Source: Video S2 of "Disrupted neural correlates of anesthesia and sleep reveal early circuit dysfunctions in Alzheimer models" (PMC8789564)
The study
The authors record hippocampal CA1 activity in mice carrying familial Alzheimer's disease mutations and in wild-type littermates, across different brain states, at 4-5 months of age.

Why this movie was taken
It is an example recording from an awake APP/PS1 mouse freely exploring a familiar open field. Excitatory CA1 neurons express the calcium sensor GCaMP6f (brighter when calcium rises), imaged at 10 Hz through an implanted microendoscope with a head-mounted one-photon miniature microscope. Upper left: raw imaging data. Upper right: the same cells after CNMF-E extraction, denoised and scaled, shown in red to yellow on black (no colour key given). Bottom: raster of detected calcium transients, unit number (0-500) against time in minutes; the white arrow marks the presented frame. By the raster axis the movie runs from about 0 to 1 min. No spatial scale bar.

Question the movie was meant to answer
What does the calcium activity of CA1 excitatory neurons look like in this mouse during active wakefulness, for comparison with a wild-type mouse?

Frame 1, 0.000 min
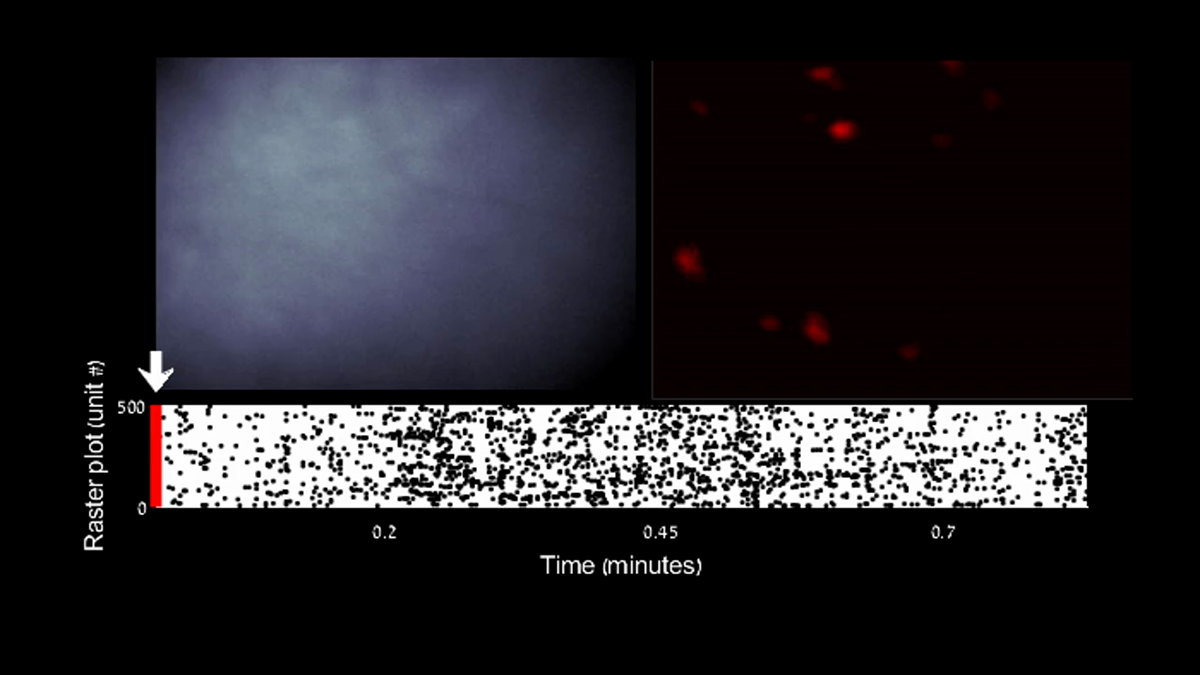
The system is the pyramidal cell layer of hippocampal CA1, whose excitatory neurons combine input from CA3 and entorhinal cortex while local interneurons restrain them. In healthy exploring animals, many of these neurons act as place cells, each firing mainly in a limited part of the arena, so only a small, changing subset is active at any instant. Spikes, especially bursts, open voltage-gated calcium channels, and GCaMP6f reports the calcium rise, which outlasts the spikes by hundreds of milliseconds. The experiment asks whether this sparse activity is altered in a mouse that is probably APP/PS1, making excess amyloid-β; other work links amyloid to hyperactive CA1 neurons while running (PMC9723144) and to weakened inhibition even before plaques form (PMC13195132).

At the start the network is quiet: only about ten cells, scattered among several hundred recorded units, carry extracted calcium signal, and most are dim, consistent with small or decaying transients. They do not form one cluster, as expected where neighbouring CA1 place cells are no more alike in firing field than distant ones (PMC12933062). Out-of-focus fluorescence hides single cells in the raw view. The raster, which shows only the next 0.83 min, is sparse here and becomes about twice as dense from 0.2 to 0.55 min, with some near-vertical bands that would mean many cells starting together. Neither locomotion nor plaques are shown.

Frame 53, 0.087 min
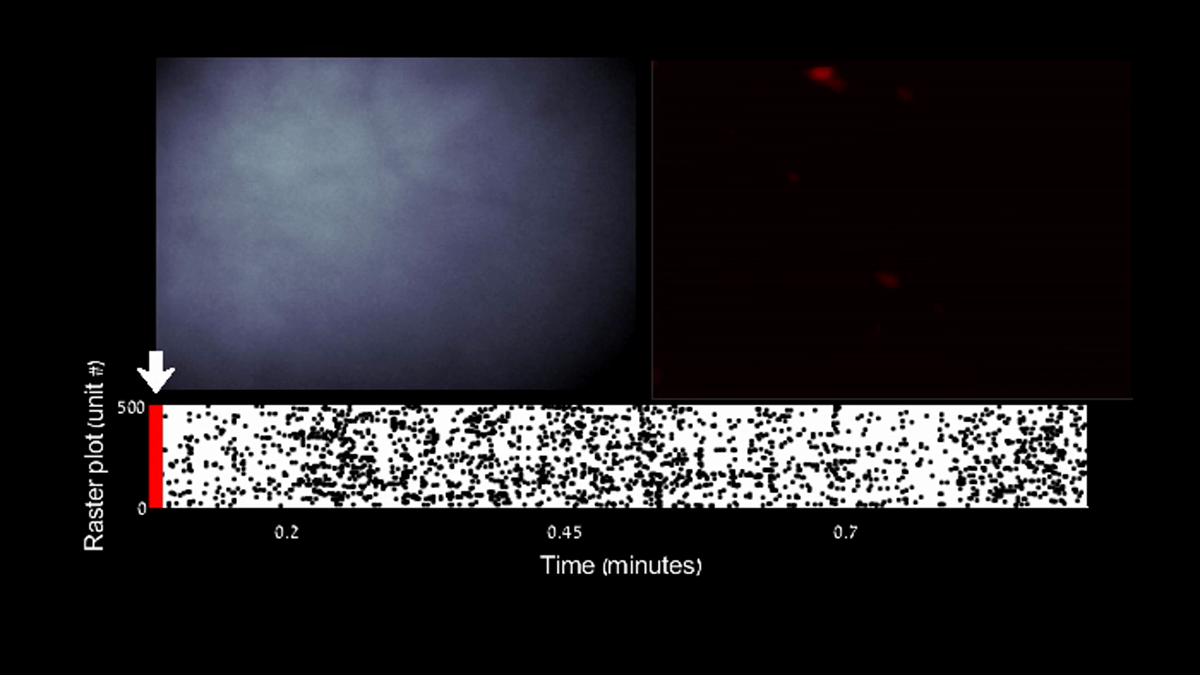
CA1 activity passes from one small group of neurons to another over these five seconds, then nearly falls silent. Roughly ten scattered cells carry signal at the start, a largely different set is active within about a second, and only about four, mostly dim, remain now. Single neurons fire strongly in turn at 0.027 and 0.032 min, and the strongest transient, at 0.045 min, also stands out in the raw view, so it is a genuine GCaMP6f rise. It halves in about half a second and is dim after one to two, probably as calcium is pumped out and the sensor unbinds it. One cell, active during the first two seconds, goes dark and lights up again now, suggesting renewed input rather than lingering calcium.

Such turnover would suit place cells as a mouse moves, but its position is not shown. This sparse stretch alone does not show hyperactivity.

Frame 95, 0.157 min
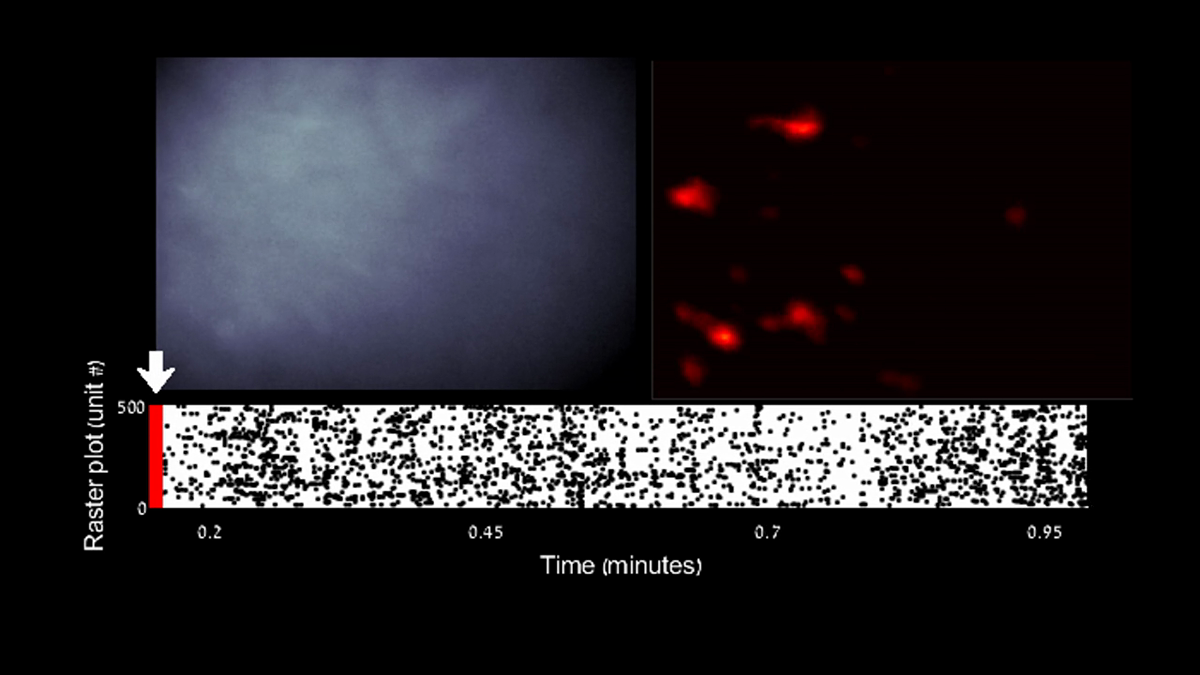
CA1 activity climbs out of its near-silence in small groups that mostly replace one another, then starts several neurons at the same instant. About ten cells carry weak signal within a second. Two then produce strong transients at 0.119 min, with matching spots in the raw view, and halve within about 0.3-0.5 s, the decay expected as calcium is cleared and GCaMP6f releases it. Single neurons follow at 0.140 and 0.147 min.

By now at least four well-separated neurons have gone from dark or dim to the strongest signals in the field within one 0.1 s frame. About ten sites rise in that frame, where chance overlap of the surrounding onsets would give about two, and the brightest are visible in the raw view, so this is a real joint calcium rise. One lies at, or right beside, one of the two cells active at 0.119 min; blur leaves renewed firing or a neighbour's firing both possible.

Shared excitatory drive, a brief release from inhibition, or a ripple-like population burst during a pause could start scattered cells together, but neither field potential nor behaviour is shown. Only about a dozen of up to 500 units take part, so this is brief co-recruitment, not a network-wide discharge.

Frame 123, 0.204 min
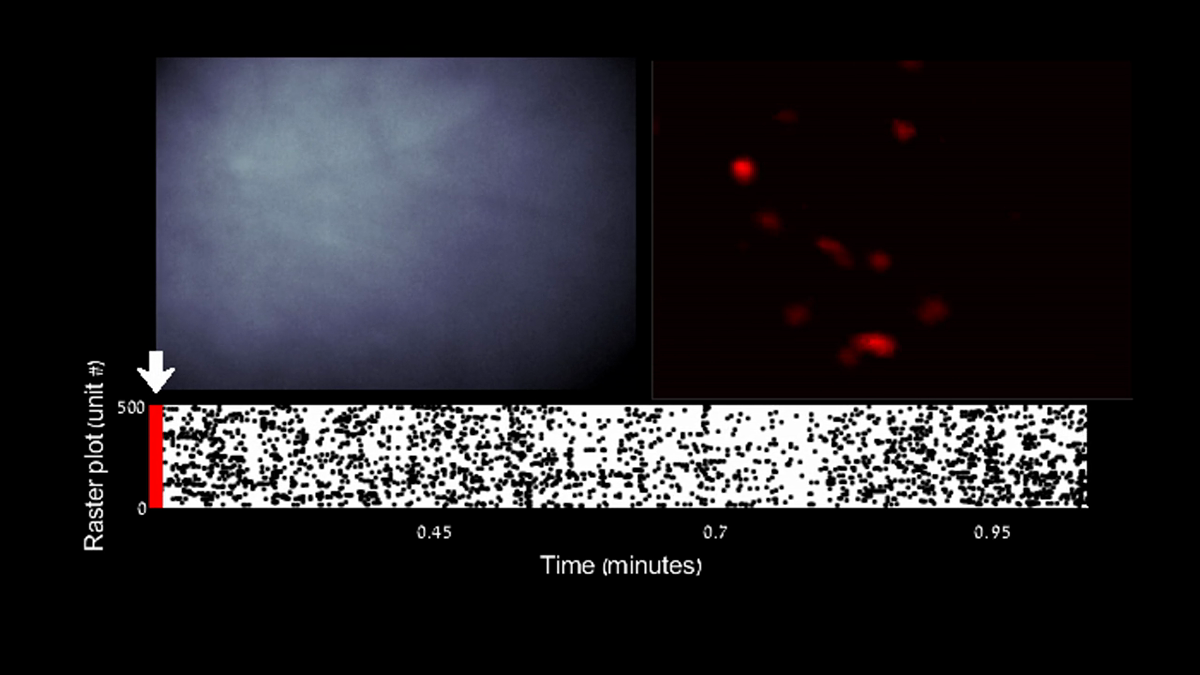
CA1 activity subsides and then rebuilds around a different small group of neurons. The group active at 0.157 min fades together within about a second, suggesting that spiking has paused while calcium is cleared. By 0.181 min a few cells light up. One neuron then goes from undetectable to the strongest signal of the interval by 0.189 min, with a matching spot in the raw view. It rises in under half a second and is dim 0.9 s later, as expected when a brief burst loads calcium quickly and slower clearance and GCaMP6f unbinding end the signal.

Not every cell is replaced: a signal from the earlier group dims, then strengthens again at 0.189 min in the same place, and another lower one flickers and recovers by 0.204 min. Renewed input to the same neurons is likely, though overlapping neighbours remain possible.

About ten cells are active now, at the edge of the denser raster stretch, so broad co-recruitment has not yet appeared. Nothing here separates amyloid-driven hyperactivity from ordinary exploratory firing.

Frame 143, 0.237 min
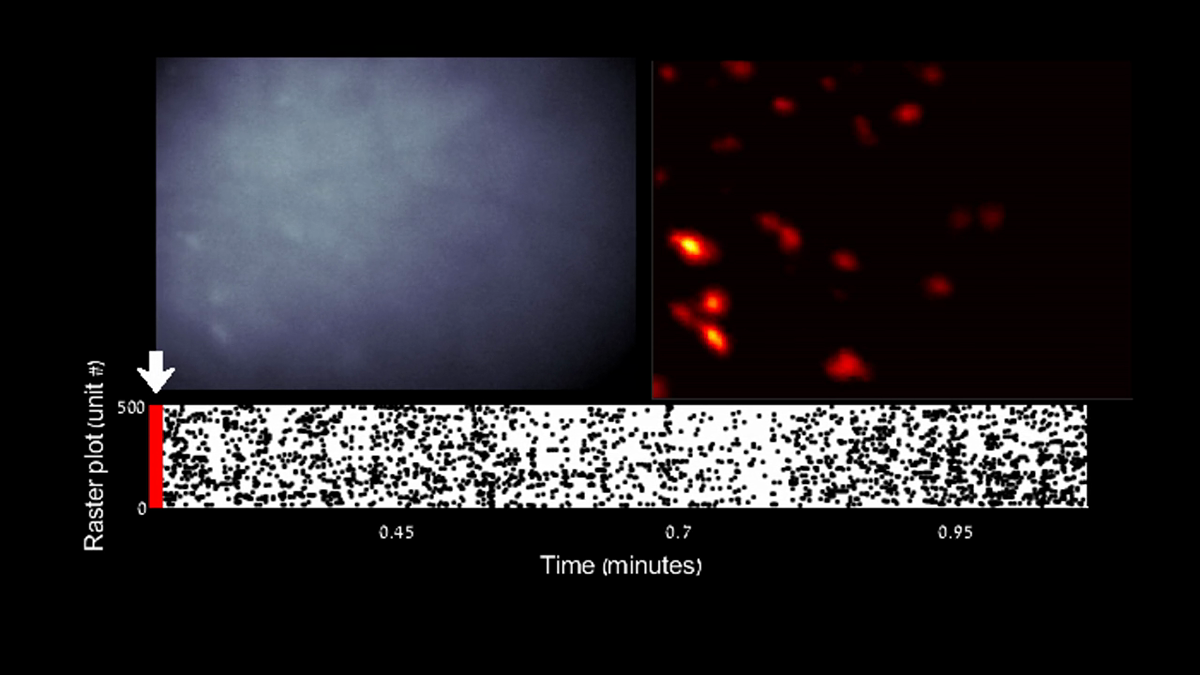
CA1 recruits more neurons and drives several harder: cells with visible calcium signal rise from about ten to roughly twenty in two seconds. The early replacements are moderate, but at 0.226 min two neurons become strong; one had been building since 0.216 min, the other lies at or right beside a cell active earlier. By 0.232 min, two neurons that were dark or nearly so 0.3 s before are the brightest, with matching raw spots, so each probably fired a burst. They are only slightly dimmer now, while one of the first pair fades sharply.

Three of these strong cells sit close together. Shared input or overlapping place fields could recruit neighbours, but so could chance; their separate spots in the raw view argue against one cell's blur explaining all three.

The rise is staggered, and about twenty of up to 500 units is still sparse: greater co-activity, not a network-wide discharge. Without the mouse's position or a wild-type comparison, it could reflect ordinary exploration or amyloid-related hyperactivity.

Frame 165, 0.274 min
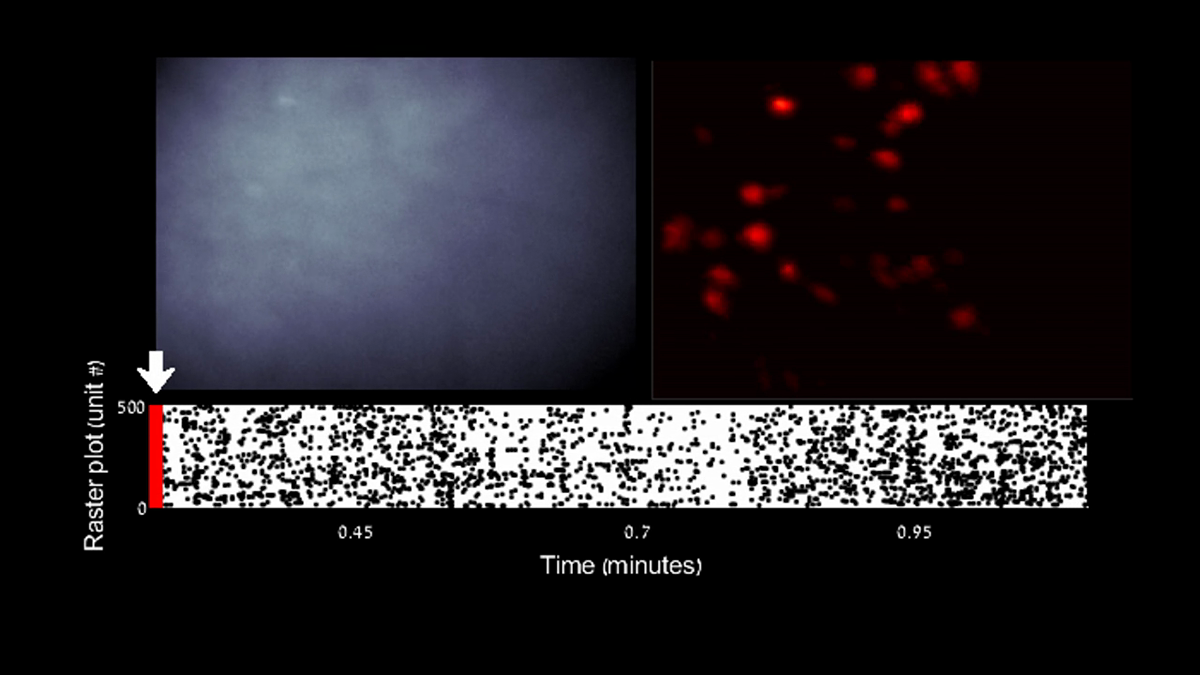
CA1 keeps roughly twenty to twenty-five neurons visibly active, but the strongest firing passes between cells rather than building into a shared discharge. The three neighbours seen at 0.237 min separate in time: one fades by 0.244 min as another strengthens, and the third declines by 0.256 min. This weakens the idea that a single synchronous input drove them together, though overlapping but offset place fields remain possible. Strong transients then arise in an elongated, more central cell at 0.249 min and in a distant neuron at 0.263 min, both with matching raw spots.

Firing durations probably differ. One of the three neighbours stays bright for over a second, suggesting repeated spikes kept replenishing calcium. Another neuron goes from undetectable to brilliant by 0.268 min and is dim 0.4 s later, more consistent with a brief burst followed by calcium clearance and GCaMP6f unbinding.

By now most signals are moderate or weak, so wider participation does not mean stronger firing. Amyloid-related hyperactivity remains untested here without the wild-type comparison.

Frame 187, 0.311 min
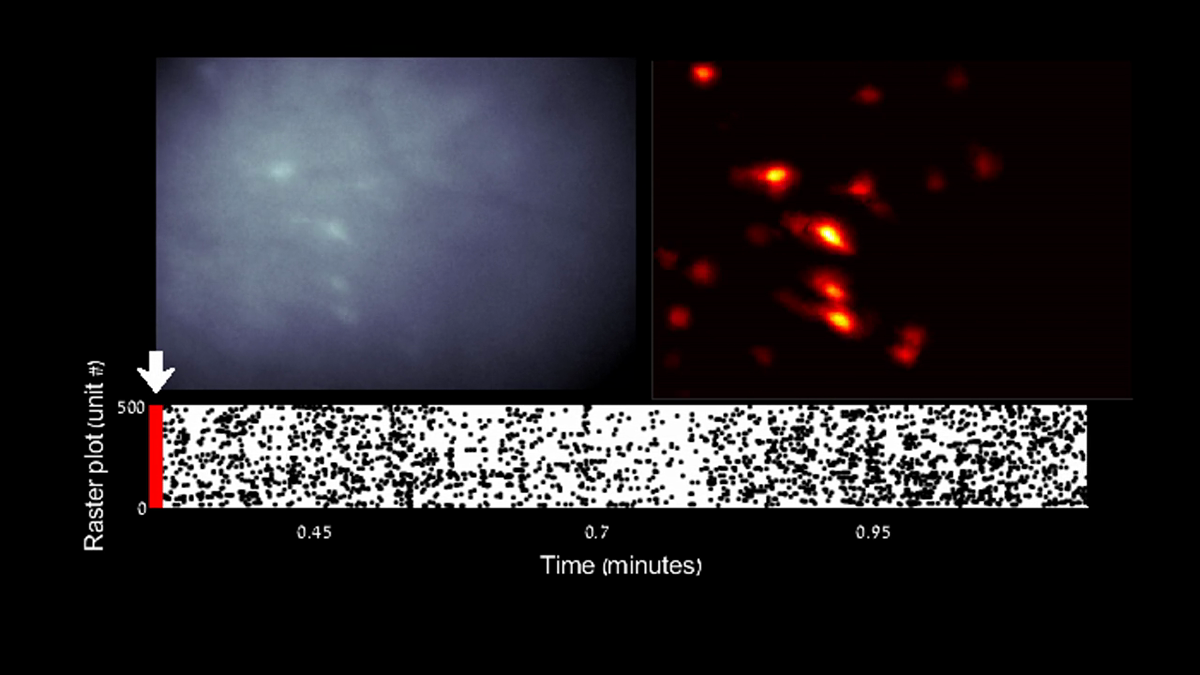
CA1 first narrows to fewer active neurons, then drives several of them hard at nearly the same time. Visible cells fall from over twenty at 0.281 min to about ten by 0.299 min, then rise to fifteen to twenty now. Single neurons become brilliant at 0.281, 0.289 and 0.303 min; the first is dim again 0.7 s later, consistent with a brief burst followed by calcium clearance and GCaMP6f unbinding. A different neuron lights up by 0.299 min, stays at its peak for about half a second and is fading now, suggesting more prolonged spiking.

Within the last 0.4 s, three neurons around it rise from little or no signal to strong transients. All four have separate matching raw spots, so blur from a single cell is unlikely. The event is wider than this group: about ten sites across the field brighten in the same 0.1 s at 0.311 min, against two or three in a typical frame. Shared excitatory drive or a brief release from inhibition could do this, although coincident place fields or chance overlap in a busy stretch remain possible. Most recorded units remain dark, so it is not a network-wide discharge, nor evidence by itself of amyloid-related hyperactivity.

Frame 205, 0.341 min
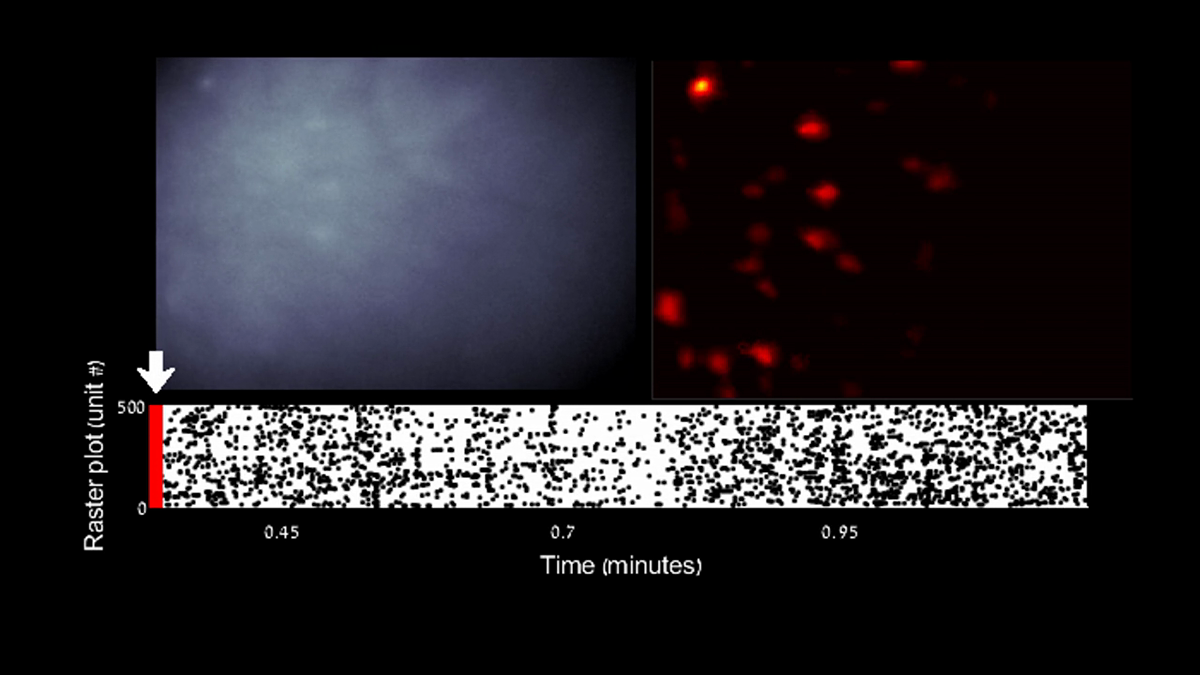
CA1 does not sustain the brief four-cell co-activation: it gives way to staggered firing in other neurons. The neuron that fired first, near 0.299 min, is also the first to end: it is weak by 0.316 min, and the one below it is nearly dark by 0.336 min, suggesting that spiking stopped and calcium was cleared. The two later cells on the other side of the group outlast it, staying clear until about 0.321 min, so the group's members stop in roughly the order they started. At one of these two sites the signal rebounds at 0.331 min, but slightly displaced, so an overlapping neighbour is at least as likely as renewed firing.

Strong transients meanwhile appear one after another: in one neuron near the field edge at 0.316 min, another at 0.321 min, and two distant cells by 0.336 min. The first loses most of its signal within 0.6 s, while the second declines over more than a second, so burst lengths probably differ.

Fifteen to twenty cells remain visible now, mostly weak. CA1 pyramidal cells have few recurrent excitatory connections, and feedback inhibition may also limit spread, though neither is measured here. The group therefore looks transient rather than the start of a runaway discharge.

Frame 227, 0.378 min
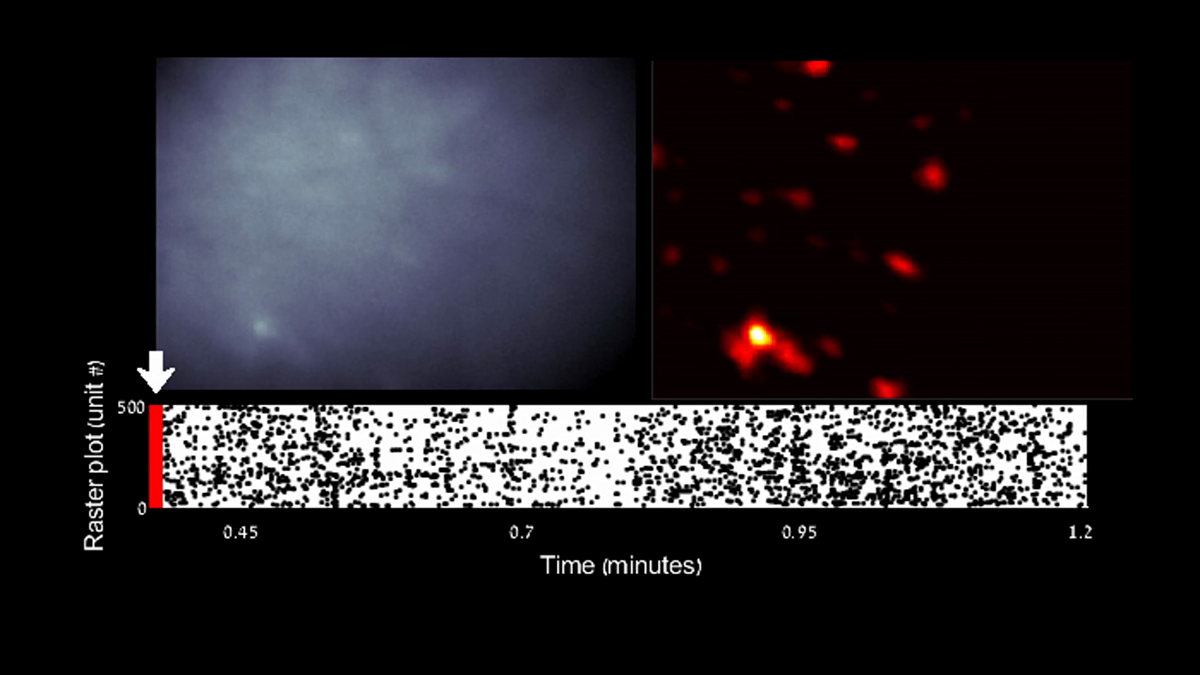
CA1 activity thins to mostly weak, scattered signals, then concentrates in a tight local group. The low point near 0.348 min is ordinary decay of earlier transients. At 0.351 min about ten sites then rise in the same 0.1 s while other cells keep fading, with matching raw increases where checked, so this is fresh joint recruitment and not a change in display brightness. A neuron at the field's edge strengthens with them, peaks at 0.358 min and is dim by 0.371 min, consistent with short bursts followed by calcium clearance; another nearby peaks at 0.361 min.

Around 0.371 min several distant neurons strengthen, and a patch that was nearly dark 0.3 s earlier lights up as adjoining signals. By 0.378 min one neuron there becomes the strongest of the interval, with a clear raw spot, while a flanking signal that led it is already weaker.

These different time courses suggest at least two neighbouring cells firing in quick succession, probably from shared drive or briefly reduced inhibition. However, the flanking signals are much less distinct in the raw view, so out-of-focus fluorescence or imperfect unmixing could enlarge the group. Elsewhere fifteen to twenty cells remain visible, mostly weak, so this is local co-activity, not a network-wide discharge.

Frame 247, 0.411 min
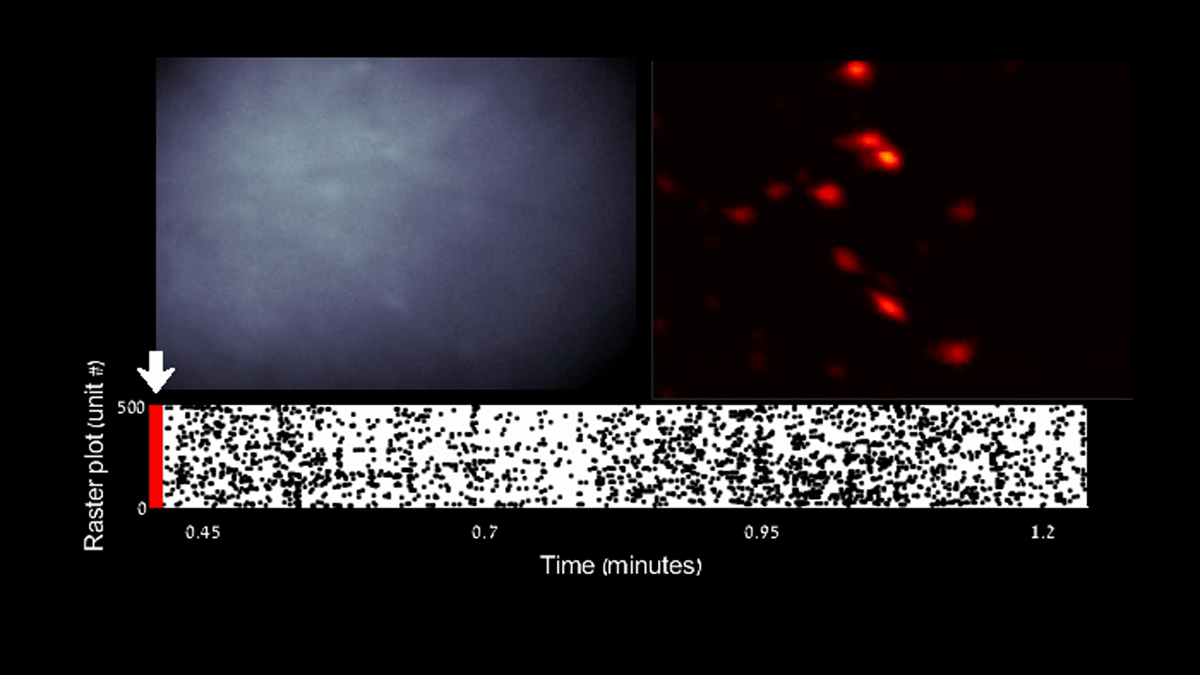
CA1 lets the tight local group decay and hands strong firing to separate neurons elsewhere. The group's brightest cell and its two flanking signals peak at about 0.383 min. The flanks strengthen while several unrelated cells dim, so a display-wide change does not explain their rise. All three then fade at the same rate, the bright cell staying about twice as strong as its flanks, as expected if spiking stopped in all of them and the same clearance followed. Their staggered onsets still suggest neighbouring cells, though imperfect unmixing remains possible. By 0.406 min the group is nearly dark.

Elsewhere, four neurons, three near the field's edge and one more central, become strong within about 0.3 s, by 0.390 min, all with matching raw spots. They are well separated, so shared drive or a brief release from inhibition is likelier than blur. The central one halves in about 0.3 s, as after a brief burst. An elongated neuron peaks at 0.401 min, and two adjoining signals appear only now, near but offset from a fading cell.

About fifteen units remain visible, so this co-firing again ends without spreading. Falling excitatory drive, spike-frequency adaptation or feedback inhibition could each end it; the movie cannot distinguish them.

